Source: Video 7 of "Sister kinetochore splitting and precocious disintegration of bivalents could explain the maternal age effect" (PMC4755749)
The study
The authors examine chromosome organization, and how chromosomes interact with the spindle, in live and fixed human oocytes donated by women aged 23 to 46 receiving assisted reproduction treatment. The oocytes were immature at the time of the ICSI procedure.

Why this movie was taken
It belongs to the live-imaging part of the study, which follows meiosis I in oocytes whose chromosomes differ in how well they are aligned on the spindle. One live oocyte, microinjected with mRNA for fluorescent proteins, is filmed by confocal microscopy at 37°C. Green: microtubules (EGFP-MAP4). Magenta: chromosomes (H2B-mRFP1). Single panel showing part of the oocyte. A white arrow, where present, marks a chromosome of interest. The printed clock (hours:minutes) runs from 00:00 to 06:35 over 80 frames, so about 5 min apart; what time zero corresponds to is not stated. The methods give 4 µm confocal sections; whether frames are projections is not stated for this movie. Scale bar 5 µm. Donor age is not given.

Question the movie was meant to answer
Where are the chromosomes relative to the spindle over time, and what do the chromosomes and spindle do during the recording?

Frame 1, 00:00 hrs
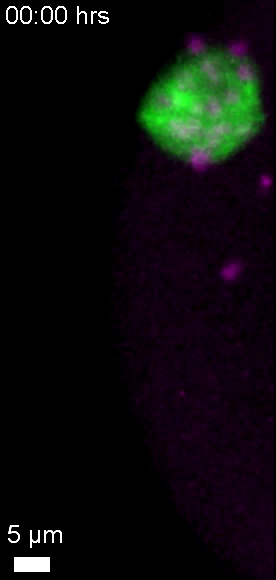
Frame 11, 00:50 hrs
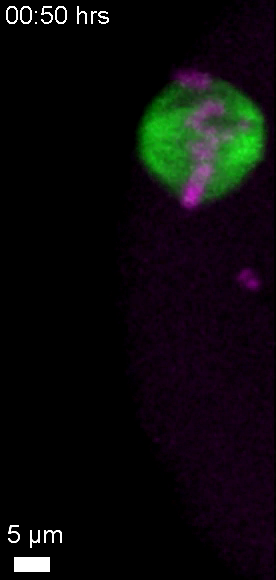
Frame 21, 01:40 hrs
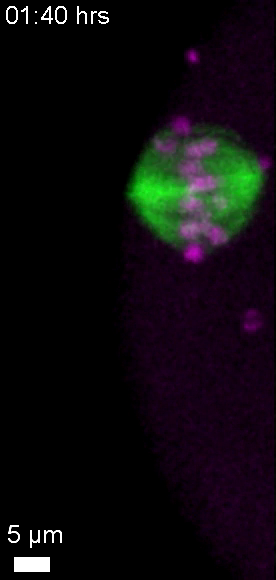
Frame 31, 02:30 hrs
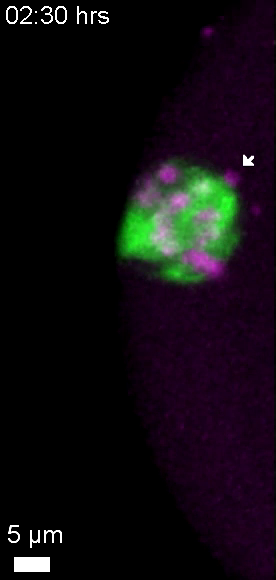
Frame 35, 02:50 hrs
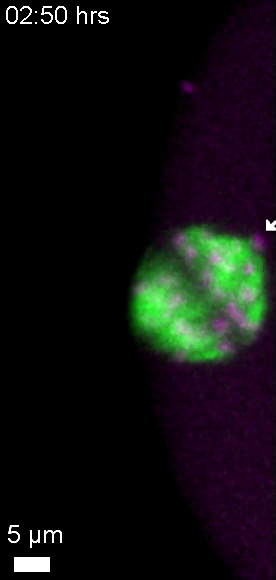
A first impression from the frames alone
A free ring-shaped or two-lobed H2B body tumbles for nearly two hours without visible microtubules. Seen: the larger cytoplasmic body alternates between ring (00:10, 01:15), two-lobed (00:30, 00:45, 01:40) and bent shapes (01:30), moves several µm, and leaves view at about 02:00 uncaptured. No EGFP-MAP4 surrounds it. Established: ring shapes are typical of bivalents with two distal chiasmata, and oocyte spindle assembly depends on signals from chromatin. Inference: this could be an intact bivalent, either below the chromatin dose needed for detectable nucleation or outside the reach of a fully formed spindle that has taken most of the assembly factors.

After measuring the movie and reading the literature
Unexplained hollow body drifts near human egg spindle
In one human egg, a ring-like red-labelled body about 3 µm wide changes shape for two hours away from the spindle; it does not look like that egg's spindle-attached chromosomes, and the film cannot show what it is or whether it carries microtubules.

What cannot be tested comes first. The movie has no DNA, centromere or membrane marker. The body leaves the field about an hour before anaphase. The green cytoplasm is displayed as exactly zero in over 99% of pixels through frame 21. So neither the identity of the body nor the absence of a small aster can be shown; only a bright, spindle-like aster is ruled out.

What is seen is one body in one oocyte. A maturing human egg should hold its 23 paired chromosomes (bivalents) on one spindle. Here a red H2B-labelled body lies 7.6-14 µm from the spindle edge in 24 of 24 frames, 00:00-01:55, then passes out of the crop. It shows a central dip in 12 of 24 frames and is compact in 7 of 24, as expected of an open ring or C seen from different sides (inference). It moves 9.6 µm in the image but only about 4.4 µm relative to the spindle, so most of the travel is shared drift.

Is it a bivalent? Among compact red objects at or near the spindle, 0 of 37 measurements show such a dip, and the body is wider and dimmer when ring-like. The fixed bivalents in source Figure 5 are solid blocks. The egg also contains other free red bodies. This leans towards a compartment or aggregate holding the reporter, but only modestly. The 37 measurements are repeated views of few chromosomes, all but one on the spindle; a ring bivalent might open up when nothing pulls on it. The body's total red is of the right order for a chromosome. Its apparent fading over two hours vanishes in frames 6-18, so it does not count against a bivalent.

In the one other live movie no such body appears, but the field is tight and the background clipped. The source paper discusses the arrowed polar chromosome; the passages and live-imaging figures examined do not mention the free body. No matching report was found, though the key predecessor PMC4477045 was unavailable. Mouse work shows that DNA beads and sperm chromatin can induce spindles and that compacted sperm chromatin may not do so quickly, so spindle-free chromatin would not by itself be a new kind of event.

I confirm the body and its changing shape, cannot confirm that it lacks microtubules, and leave its identity open: a compartment or aggregate about 42%, a free bivalent about 33%.

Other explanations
1) Intact ring bivalent free in the cytoplasm (first reader), about 33%. FOR: H2B reporter, ring/two-lobed/bar views, integrated red of the same order as rim chromosomes, no robust fading. AGAINST: ring-like when 0 of 37 spindle-side measurements are; source Fig. 5 bivalents are solid blocks, though those too are on the spindle. Not tested: centromeres, DNA, anaphase.
2) Other chromatin (degenerating fragment, engulfed cumulus-cell DNA), about 20%. FOR: H2B signal, odd shape. AGAINST: no DNA stain; methods kept only morphologically normal oocytes.
3) Lipofuscin/refractile body by autofluorescence alone, about 4%. FOR: such bodies occur in human oocytes with yellow autofluorescence (PMC6955588). AGAINST: no green signal, but green is clipped.
4) Imaging artefact, about 1%: continuous over 24 of 24 frames and well above background.
5) Why it lacks a spindle (too little chromatin, or assembly factors taken by the main spindle): untestable, since neither chromatin identity nor absence of microtubules is established.

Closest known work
Nearest opened: PMC4755749 (source, in passages): same movie and misaligned chromosomes at the spindle; left as new is only the description of one free ring-like body of unknown identity.
PMC7925012 (opened in passages): review; human oocyte spindles form mainly through Ran-GTP around chromosomes. Background only.
PMC2664963 (opened in passages): DNA beads and sperm chromatin induce spindles in mouse eggs; other species, stage and DNA amount.
PMC2746308 (opened in passages): compacted sperm chromatin does not rapidly induce a spindle in mouse eggs, so chromatin without a spindle is already a known kind of situation.
PMC6955588 (opened in passages): refractile, lipofuscin-containing bodies in human oocytes; no H2B-labelled ring in those passages.
PMC6080919 (abstract only): chromosome capture in starfish oocytes also needs actin.
PMC4477045 (Holubcova 2015, key predecessor) and PMC3455008 could not be opened, so an earlier description there is not excluded.

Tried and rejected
Fading as evidence against a bivalent: held in my first analysis but dropped, because it disappears in frames 6-18 (0.00 ± 0.11). First hollow-shape comparison used hand-picked spots, several being repeat views of one chromosome, and local maxima that could miss rings; replaced by whole filled objects, still restricted to compact, green-poor objects. Green averaging rejected as proof of absence because the cytoplasm reads 0. Tracking of the upper small spot in a check jumped to the spindle and was discarded; the rerun is reliable to about frame 28-34. Automatic tracking of post-anaphase spots jumps between objects, so no trace is claimed. The arrowed chromosome's brightening covers mostly later frames and was not used. Counting 23 bivalents was not attempted because chromosomes overlap. A check crashed and was rerun as a check.

